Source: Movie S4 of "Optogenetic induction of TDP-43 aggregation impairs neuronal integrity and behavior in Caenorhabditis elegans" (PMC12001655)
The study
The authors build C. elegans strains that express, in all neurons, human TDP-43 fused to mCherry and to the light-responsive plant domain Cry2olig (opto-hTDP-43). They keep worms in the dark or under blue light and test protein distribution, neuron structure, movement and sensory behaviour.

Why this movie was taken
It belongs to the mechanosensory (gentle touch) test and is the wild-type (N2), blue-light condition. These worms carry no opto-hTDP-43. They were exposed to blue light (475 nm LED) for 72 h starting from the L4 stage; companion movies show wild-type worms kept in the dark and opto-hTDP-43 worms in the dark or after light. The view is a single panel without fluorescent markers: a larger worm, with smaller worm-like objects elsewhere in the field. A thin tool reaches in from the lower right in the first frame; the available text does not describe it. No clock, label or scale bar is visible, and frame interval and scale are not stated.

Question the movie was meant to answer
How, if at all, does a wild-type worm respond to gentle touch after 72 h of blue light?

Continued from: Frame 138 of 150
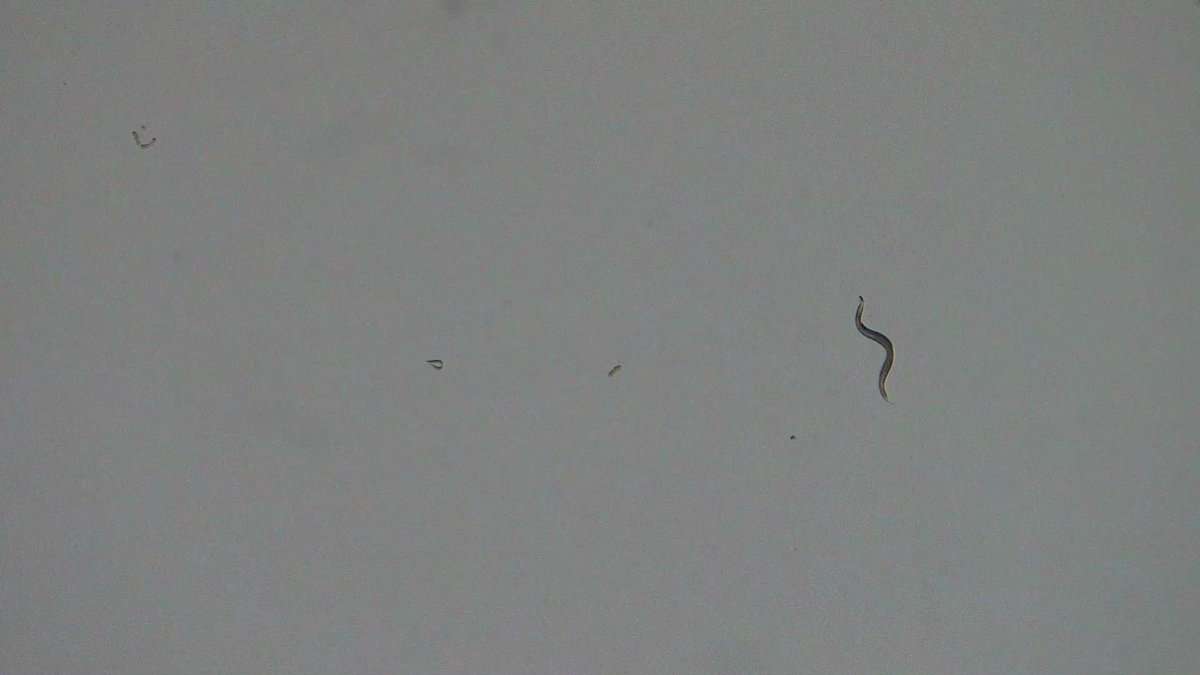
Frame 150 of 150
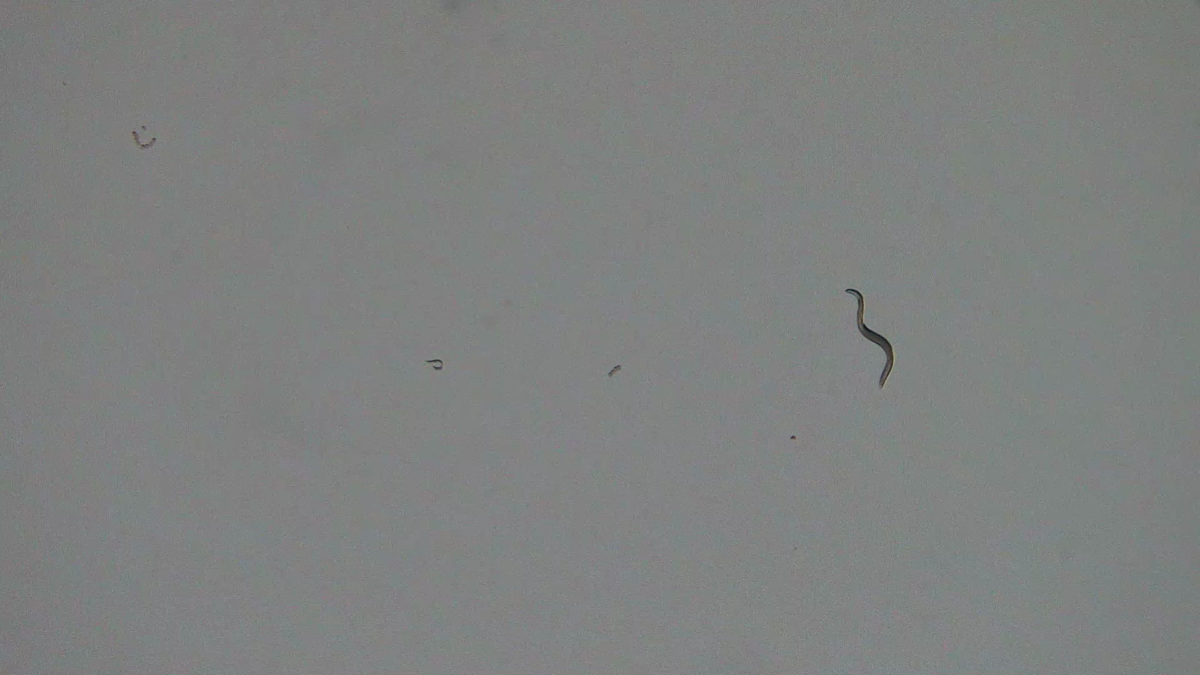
The worm ends the movie still crawling forward, and the slight flex at the end of the last interval has become a full head swing. The leading tip curls steadily to one side into a new hook, while the trailing end is drawn in by about a tenth of body length. The bends between stay nearly fixed on the agar, so slip is now small. Head and neck muscles are probably setting each new bend, with B-type motor neurons passing it rearward under continued AVB drive.

With no hair present, this adds nothing about touch itself. Taken as a whole, the movie shows a wild-type worm that, after 72 h of blue light, can crawl forward, back away just after a stroke behind the head, pause, and resume forward crawling on a course turned by roughly 35 degrees. That fits a working but modest anterior touch response. Because the retreat is short and contact was never certain, one animal cannot separate it from a spontaneous reversal; repeated touches and the dark-kept wild-type controls would be needed.

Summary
The worm's gentle-touch circuit is known from other work: ALM and AVM in front drive reversal through AVD and AVA, while PLM behind drives forward movement through PVC and AVB (PMC4281349). No clock is shown, so times are frame numbers. The worm crawls forward (1–10) and slows to about half its opening pace as the hair crosses its midbody and then its neck (10–25). The hair lifts, the worm halts (26–27), and from frame 28 it backs away from the stroked head. A second sweep (33–39) stays out of focus and probably passes above it. The reversal is fastest between frames 40 and 48, fades between 52 and 62, and totals about a third of a body length. The head then bends, the worm restarts forward (62–81), and it crawls on without the hair until frame 150, on a course turned by roughly 35 degrees. Coordinated locomotion and motor switching survive 72 h of blue light in this animal.

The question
The movie answers partly. The worm probably responds to an anterior stroke by halting, backing up and then moving forward on a new course. Frames 20–25 show the probable stroke on the neck, 28–62 the retreat, and 62–100 the restart. The stroke is in sharp focus, the reversal starts within a frame or two of its end, and its direction is right for ALM and AVM. Head and tail are well supported by the pale region behind the dark head tip and the fine tail spike. The order fits a working, modest touch response. In the companion movies, a dark-kept wild-type worm also moves away from a hair laid across one end, without a visible dent, whereas the light-exposed opto-hTDP-43 worm stays in place under a hair that grooves the agar. However, contact and force are not measured here, and a spontaneous reversal remains possible. One worm per condition cannot show whether blue light changed sensitivity; that needs repeated touches and known frame timing.

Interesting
First, the worm slows while the hair passes (10–25) but reverses only after it lifts. Touch receptor neurons respond at both the onset and the offset of pressure (PMC6692131), so the lift may have been the effective stimulus, or touch may suppress forward drive before AVA is active enough for reversal. Confidence is low; calcium imaging of AVA and AVB during calibrated strokes, with sham passes and *mec-4* mutants, would test this.

Second, the retreat ends with a head bend and a new heading (62–150) without an omega turn. Other work finds that short touch-evoked reversals mostly end in shallow head bends and modest changes of course, while omega turns follow long ones (PMC3614513). The heading change is clear, its link to touch uncertain; comparing turn angles after touch and after spontaneous reversals would help.

Third, one small worm-like body folds gradually into a hairpin (mostly 1–52) and then barely changes, while the other small objects never move. It is probably a living larva; its small travel could reflect youth, poor traction or light stress. I am confident of the folding, not the cause; staging larvae and tracking them in light and dark would help.

